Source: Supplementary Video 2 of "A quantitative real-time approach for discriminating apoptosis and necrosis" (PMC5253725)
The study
The authors build a live-cell tool for following how single cancer cells die. Human U251 cells stably express two probes: a soluble FRET caspase sensor (ECFP and EYFP joined by a DEVD linker that active caspases cut) and DsRed targeted to mitochondria, which is not soluble.

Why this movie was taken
To follow the two-probe cells after adding the drug doxorubicin (200 ng/ml). It is a single panel of merged ECFP, EYFP and DsRed channels from a fluorescence microscope. Intact sensor looks blue-green; cutting of the sensor reduces FRET and shifts a cell towards blue. Red is mitochondrial DsRed. In the design of the assay, a cell whose membrane becomes leaky would lose the soluble sensor but could keep the red. Images were taken every 10 min, for about 24 h according to the text; the file has about 151 distinct frames. No clock or scale bar is seen in the first and last frames, and the time of the first frame after drug addition is not stated.

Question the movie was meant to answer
What happens to the sensor colour and the mitochondrial red signal in individual cells during doxorubicin treatment, and when?

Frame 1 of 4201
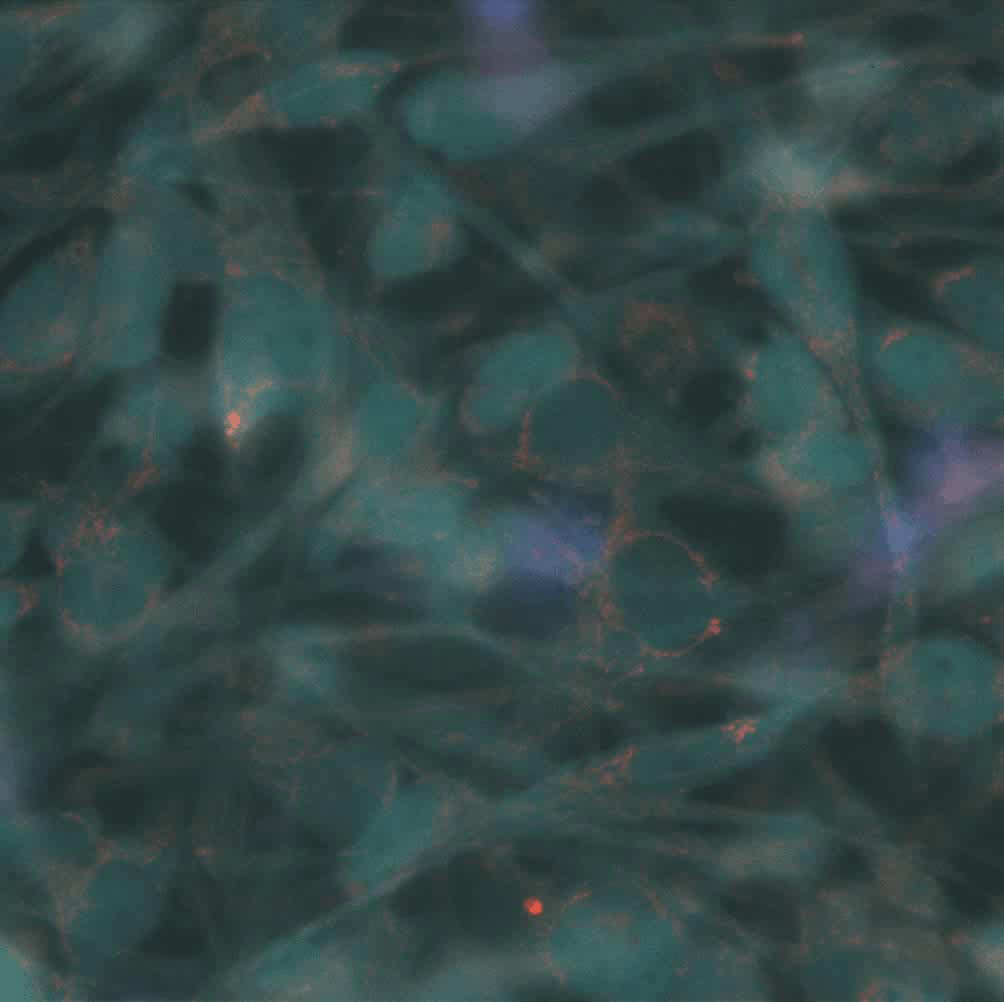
These are U251 glioblastoma cells in a crowded, overlapping culture, each carrying two reporters. The soluble caspase sensor fills the cytoplasm and nucleus; while its DEVD linker is whole, excited ECFP passes energy to EYFP. DsRed is held inside mitochondria, so it should stay with the cell body even if the plasma membrane leaks. Doxorubicin poisons topoisomerase II and breaks DNA; in other work, such damage can lead over hours, often through p53 signalling or mitochondrial permeabilization, to activation of caspases-3 and -7, which cut DEVD. U251 carries mutant p53, so any death here probably relies on other routes. The experiment asks whether each cell cuts its sensor, loses it through a leaky membrane, or does one and then the other.

Most cells are still intact and without detectable caspase activity: they are spread with long processes, retain sensor with the uncleaved FRET signal in smooth oval nuclei, and keep thread-like or granular mitochondria around those nuclei. A few blurred patches already show the low-FRET signal. They are probably rounded, caspase-active cells lying above the focal plane, though debris or autofluorescence could look similar. One compact, bright DsRed body may be a remnant of a dead cell, but its origin is not visible.

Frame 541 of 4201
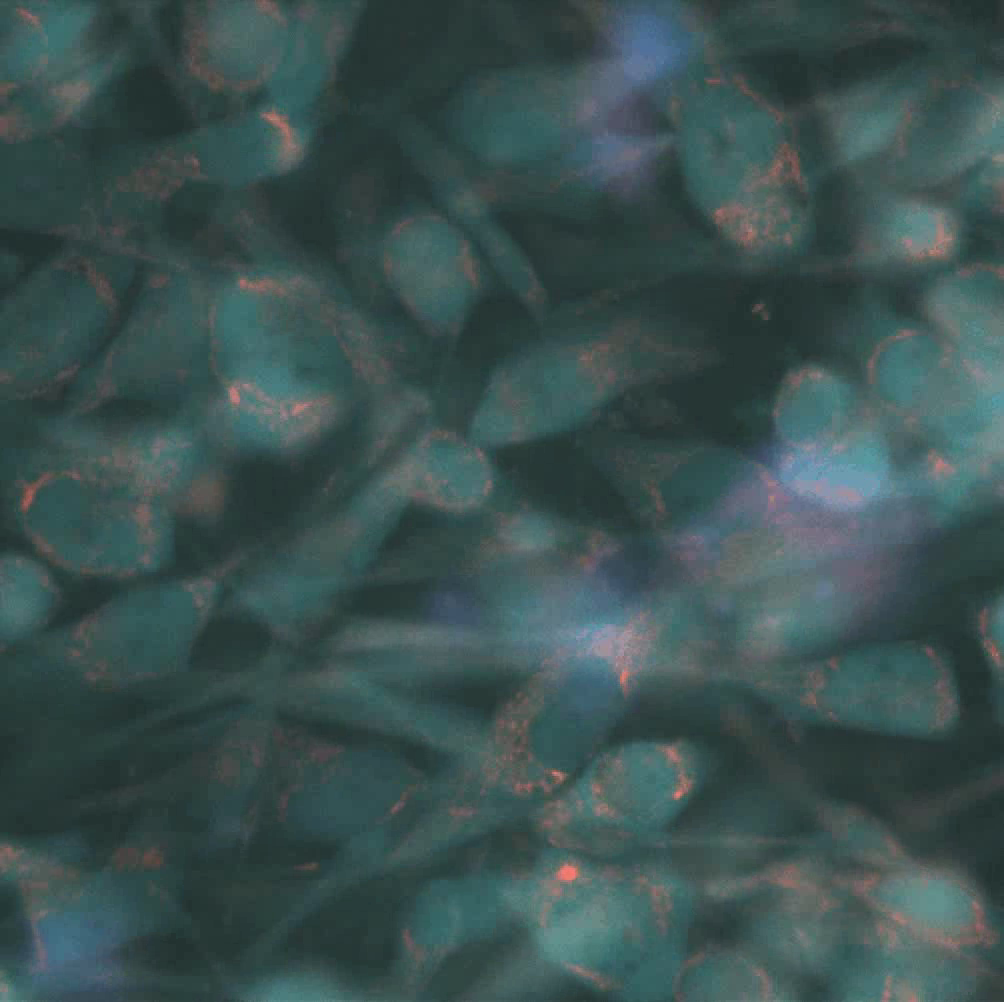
The culture is contracting before most of its cells show detectable caspase activity. Over roughly three hours, inferred from the 10-min interval, many cells draw in their processes and become more compact, opening gaps between neighbours. One elongated cell pulls its long tail back toward its body, and its mitochondria gather at the retracting end. Loss of adhesion with actomyosin contraction would explain this, as a response to DNA damage or as ordinary migration; without untreated cells the two cannot be separated. DsRed stands out more around many nuclei, probably because mitochondria crowd into the shortened cells, although refocusing could contribute.

Most compact cells keep uncleaved sensor, so rounding does not yet mean caspase activation or membrane leakage. One of two adjoining cell bodies gradually brightens and shifts toward the low-FRET signal while keeping its DsRed. It may be starting to cleave sensor, but the blurred low-FRET material overlapping it could produce the same shift.

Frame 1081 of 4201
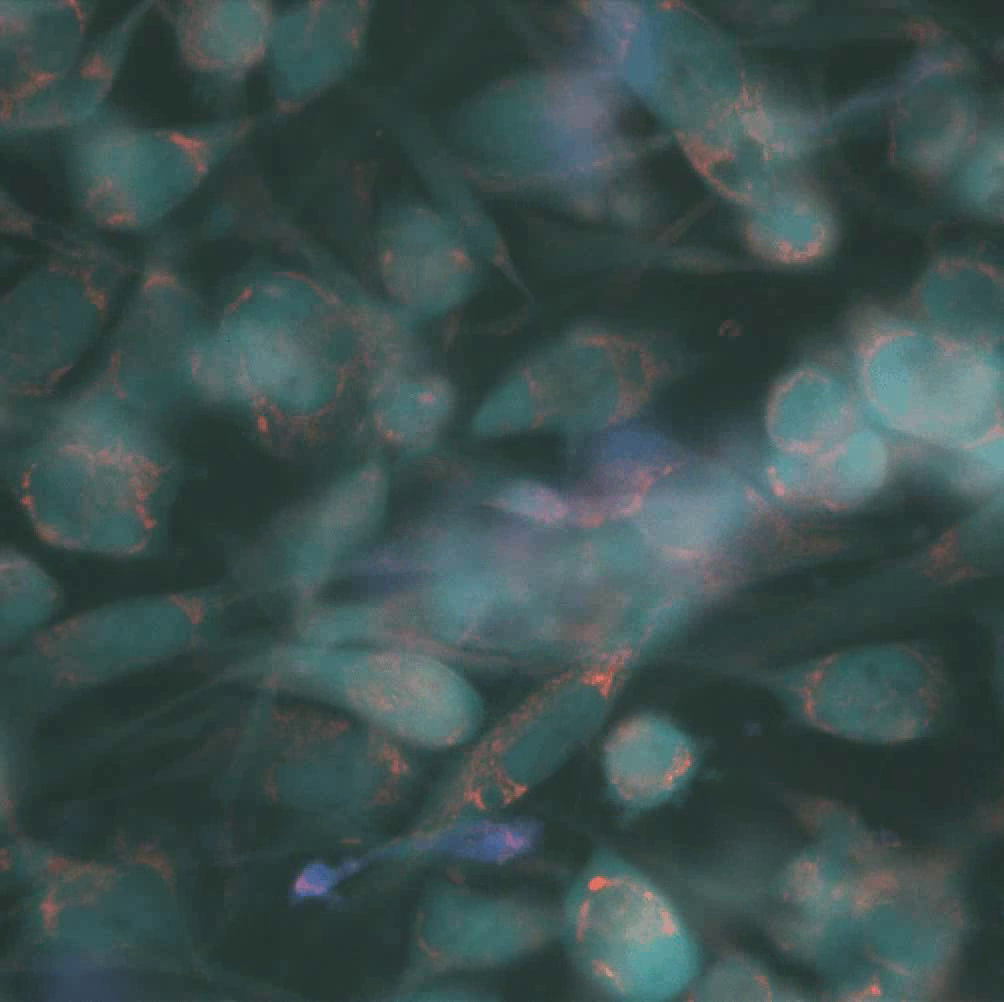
Most cells are still alive, with uncleaved sensor and intact membranes about six hours into the movie, and they are still crawling. Beside the elongated cell, two compact cells appear to slide past one another: one probably passes across it, while a neighbour takes its place and rounds up, with small projections at its edge. Both keep sensor and DsRed, so this is probably migration rather than division or death.

A faint spindle beside the elongated cell is probably the first to switch. Its body starts with uncleaved sensor at about 4 h, turns low-FRET over roughly 40-50 minutes, then pulls in its trailing end until two dense lumps remain joined by a thin strand. Caspase cleavage with contraction fits, and it keeps both probes, so its membrane probably has not leaked. An uncleaved process overlaps it and may blur the timing, or a low-FRET cell may have slid out from beneath.

The adjoining cell I suspected of cleaving its sensor now looks uncleaved as the low-FRET material moves off it; that shift was overlap.

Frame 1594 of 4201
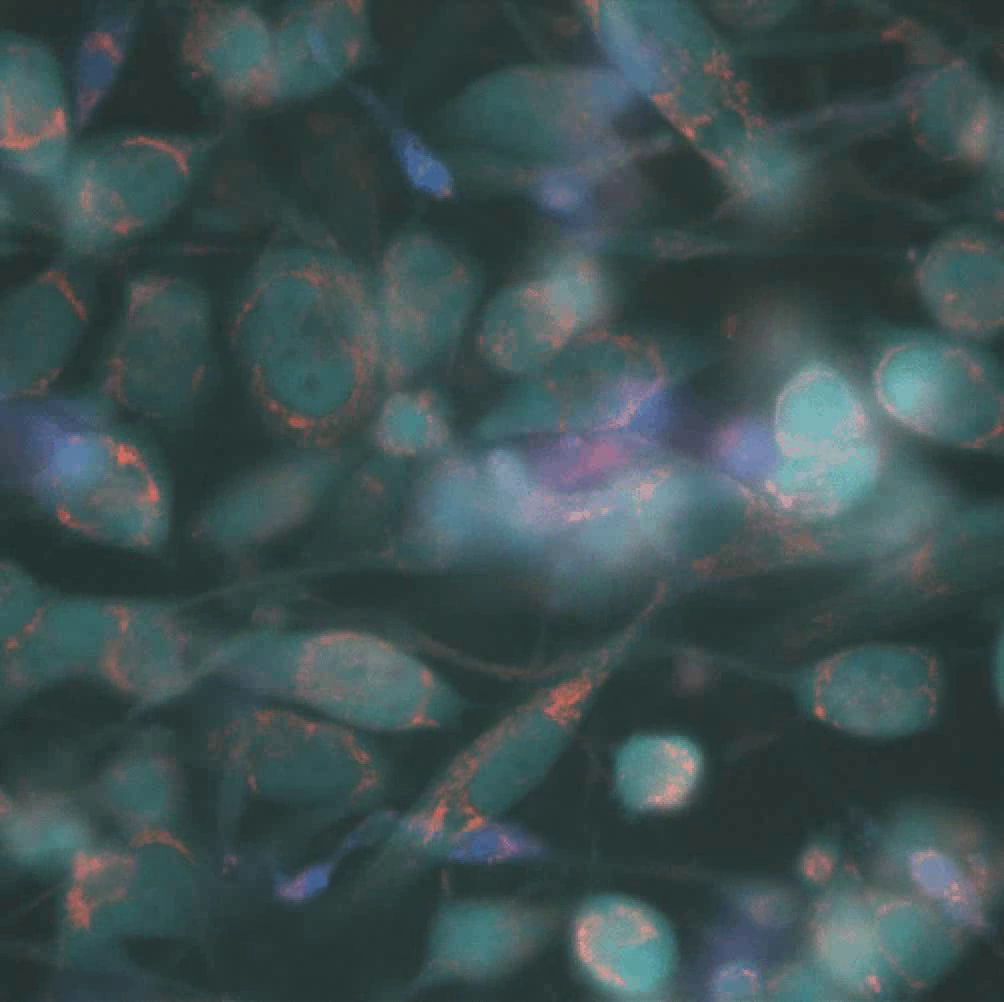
Caspase activation is now clear in individual cells at different times, while most of the culture stays alive at about 8.8 hours into the movie. The clearest case is a slender cell above the central cluster: at about 8.2 hours its whole body and process lose FRET within one 10-minute step, in place and with the outline unchanged. Over the next 20-30 minutes it contracts into a compact body with a thin trailing process. Abrupt DEVD cleavage before contraction fits, since in other cells executioner caspases also cut ROCK1 and so drive actomyosin contraction [PMC11139034]. A spindle-shaped cell near the upper left switches the same way in the last 10 minutes, keeping its compact DsRed patch.

The two-lobed cell has kept both probes for over four hours since it turned low-FRET, so its membrane probably has not become grossly leaky.

Other low-FRET bodies appear beside or over uncleaved neighbours, where overlap hides their origin. Meanwhile, a rounded cell leaves its neighbour, crosses a gap and elongates with its sensor uncleaved, so rounding alone does not mark commitment to death.

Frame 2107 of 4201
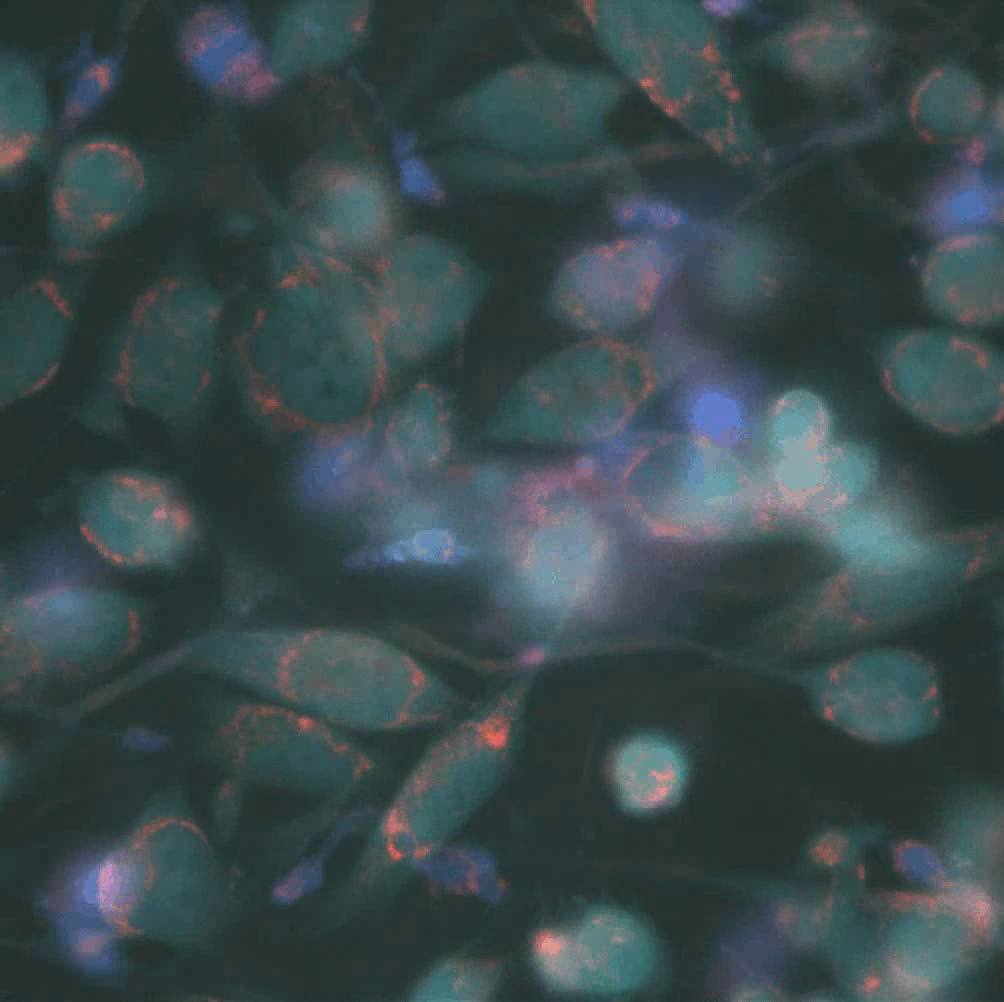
More cells now switch to the low-FRET state, one by one and abruptly, while most neighbours keep uncleaved sensor at about 11.7 hours. Two switch in place. A cell at the right edge loses FRET within 10 minutes at about 11.2 hours, still nearly full-sized, then contracts over half an hour with its DsRed clump retained. One 10-minute step later, one of the two touching cells near the upper edge does the same with its DsRed still bright, while its partner does not change. This strengthens the case for all-or-none caspase activation, which in other cells follows mitochondrial permeabilization and cytochrome c release. DsRed would probably persist through that step, since a matrix protein need not escape with cytochrome c.

A second low-FRET mass appears beside an uncleaved cell at lower left, but a blurred body was nearby beforehand, so it may have moved in. The round low-FRET cell beside the bright pair sharpens, then deepens in signal; focus could contribute. The two-lobed remnant has held both probes for about seven hours, so no gross leakage has followed cleavage there.

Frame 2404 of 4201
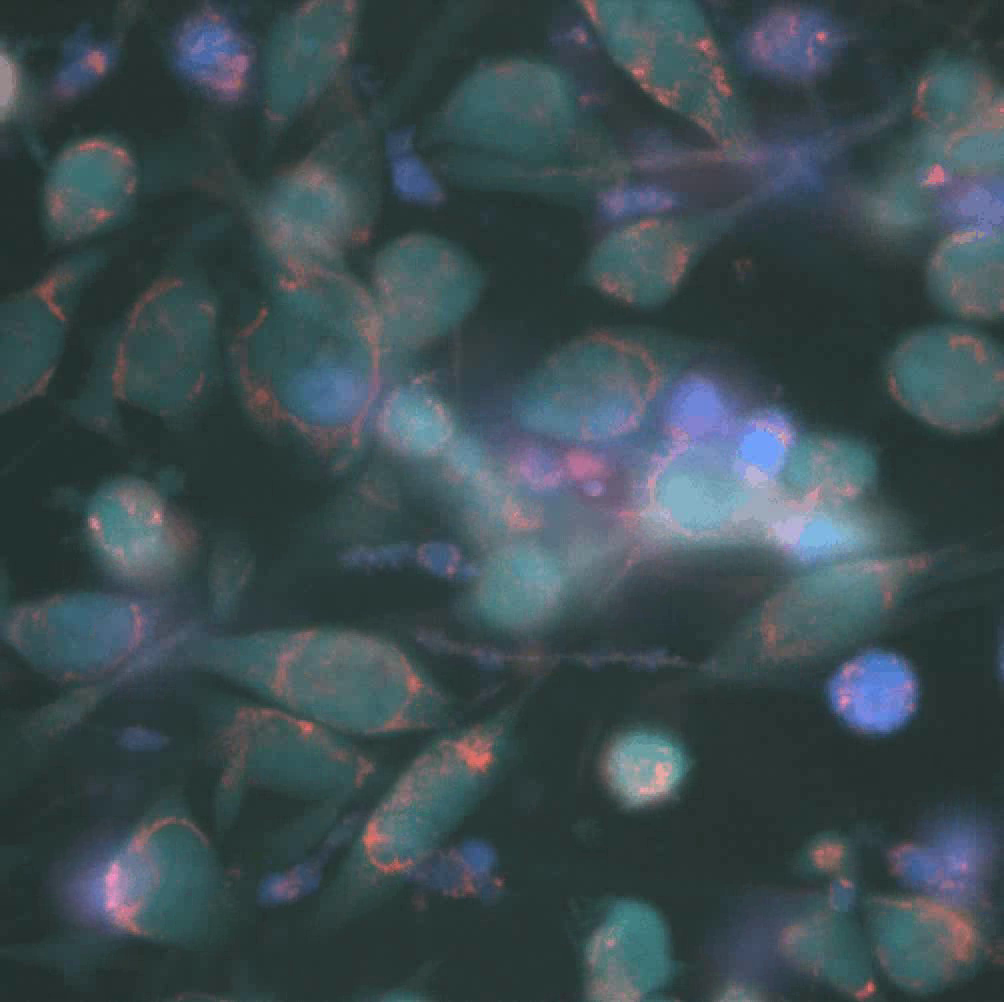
Caspase activation is spreading to more cells at about 13.3 hours, and one isolated cell now shows the switch almost free of overlap. The oval cell at the right of the clear area keeps uncleaved sensor until about 12.7 hours, then loses FRET within one 10-minute step while still nearly full-sized. Over the next half hour its diameter falls by about a fifth and it rounds into a sphere. Its long process also turns low-FRET and beaded, and seems to separate from the body. DEVD cleavage throughout the cytoplasm, followed by cytoskeletal collapse, would explain this order. The body keeps strong sensor and punctate DsRed, so its membrane has not grossly leaked.

Soon afterwards, a cell near the upper right edge switches with its DsRed retained, and a compact low-FRET body replaces the upper cell of the bright pair. That body's brightness could reflect ECFP released from FRET plus shrinkage.

The older slender low-FRET cell keeps its sensor signal. The larger lobe of the two-lobed remnant pushes out a round bleb that fills with sensor, while its DsRed stays behind in the paler body.

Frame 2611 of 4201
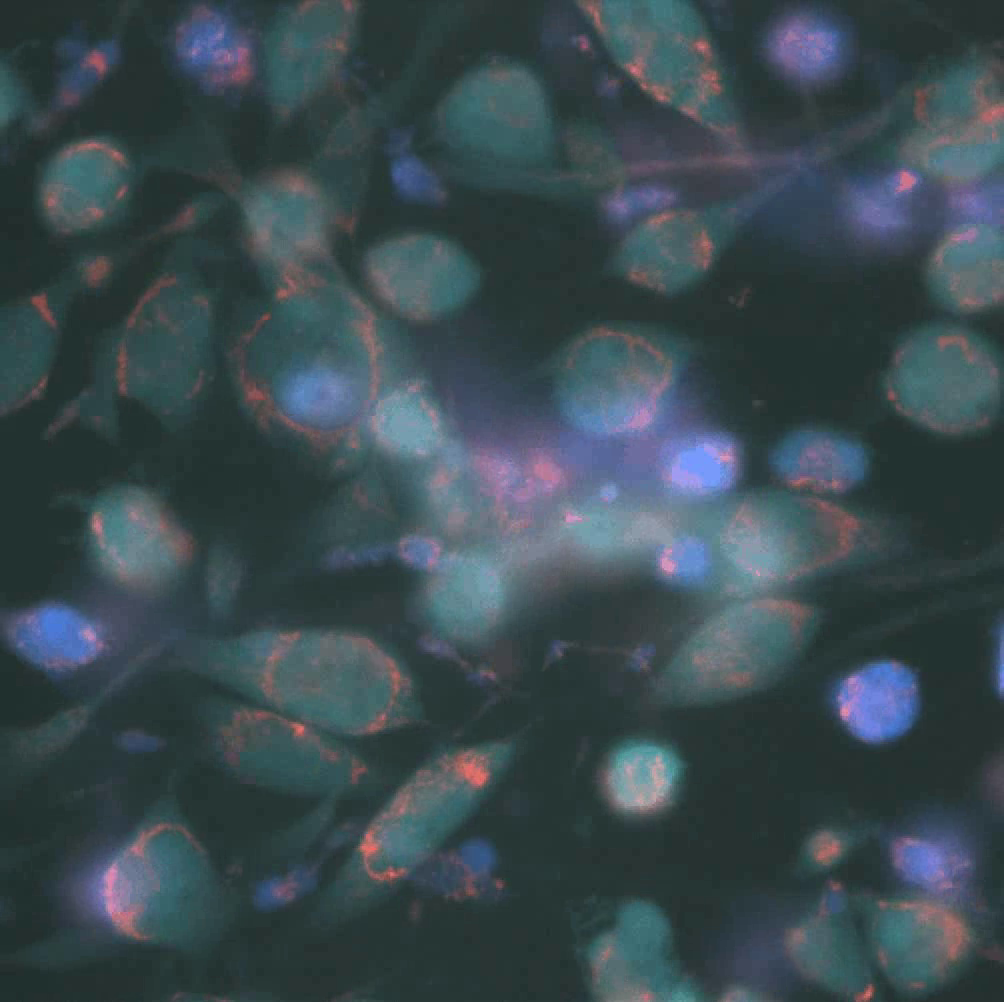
At about 14.5 hours, two more cells have activated caspases, each on its own schedule. The cell at the left edge, until now only faintly tinted while a blurred low-FRET body drifted across it, loses FRET within one 10-minute step at about 13.5 hours. It then contracts into a compact, brighter body that keeps DsRed. Here the loss of FRET again comes before most of the shrinkage, as expected if executioner caspases also cut cytoskeletal regulators. To the right of the central cluster, an oval cell pulls clear of its neighbours with uncleaved sensor, then loses FRET over 10-20 minutes near the end. It now stands free, so overlap is an unlikely explanation.

The isolated sphere still holds both probes more than an hour after switching, arguing against gross leakage. Its shed process breaks into separate beaded fragments, probably because its cytoskeleton has failed.

In the cluster, a large uncleaved cell probably crawls out past two compact low-FRET bodies, which shift the opposite way; its brief brightening was overlap, so living neighbours still migrate among dying cells.

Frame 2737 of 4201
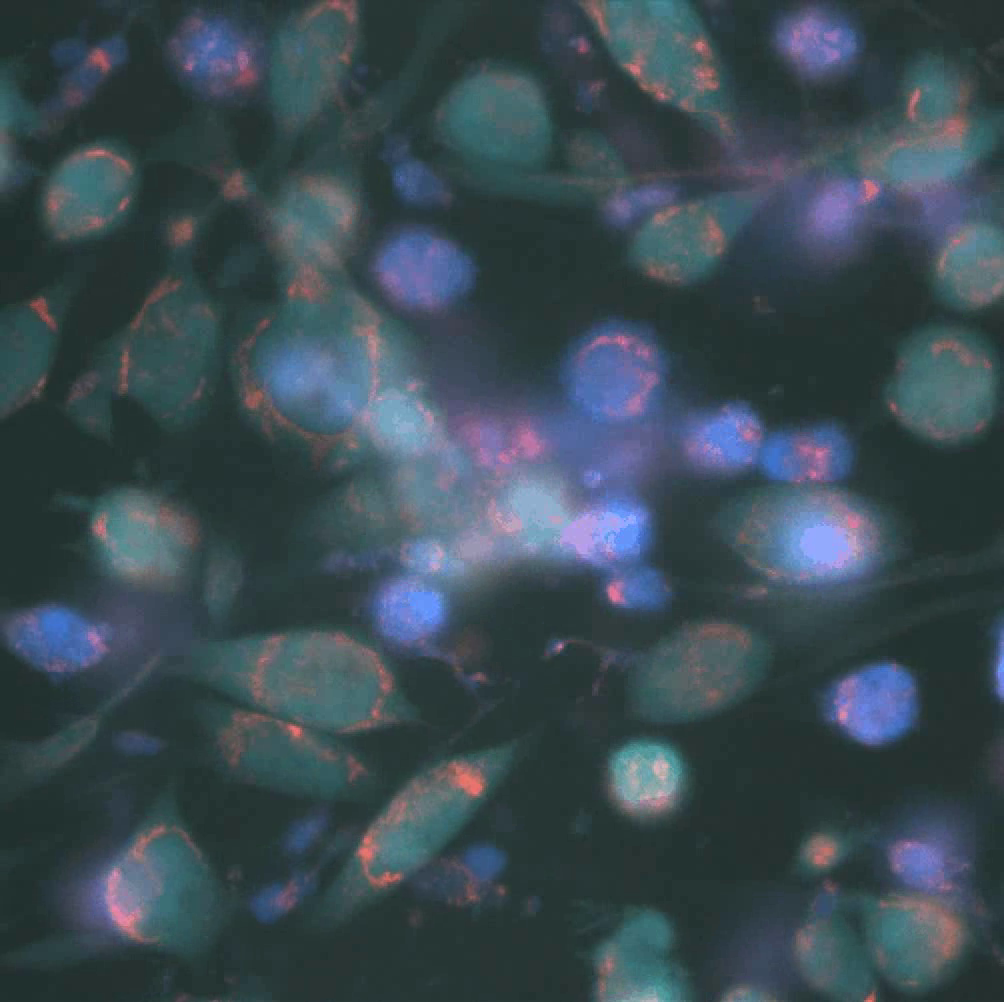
Caspase activation reaches several cells in and around the central cluster within about 40 minutes, by roughly 15.2 hours. Three cells switch visibly in place. The cell at the cluster's lower edge loses FRET within about 10 minutes, then contracts and brightens. The free oval cell above the cluster follows about 20 minutes later, and 10 minutes after that the large cell with a ring of mitochondria, which rounds up but keeps that ring. FRET loss ahead of full shrinkage again puts DEVD cleavage early in the collapse. Their closeness in time could reflect related cells or similar damage, or chance, since other neighbours stay uncleaved.

The cell that had pulled clear of the cluster deepens its low-FRET signal and contracts, supporting real cleavage. A very bright low-FRET body also develops over an uncleaved cell to the right, whose outline and mitochondria persist around it; it is probably a second, overlying cell.

The newly switched cells keep sensor and DsRed, as does the isolated sphere about two hours after switching, so gross leakage is not evident.

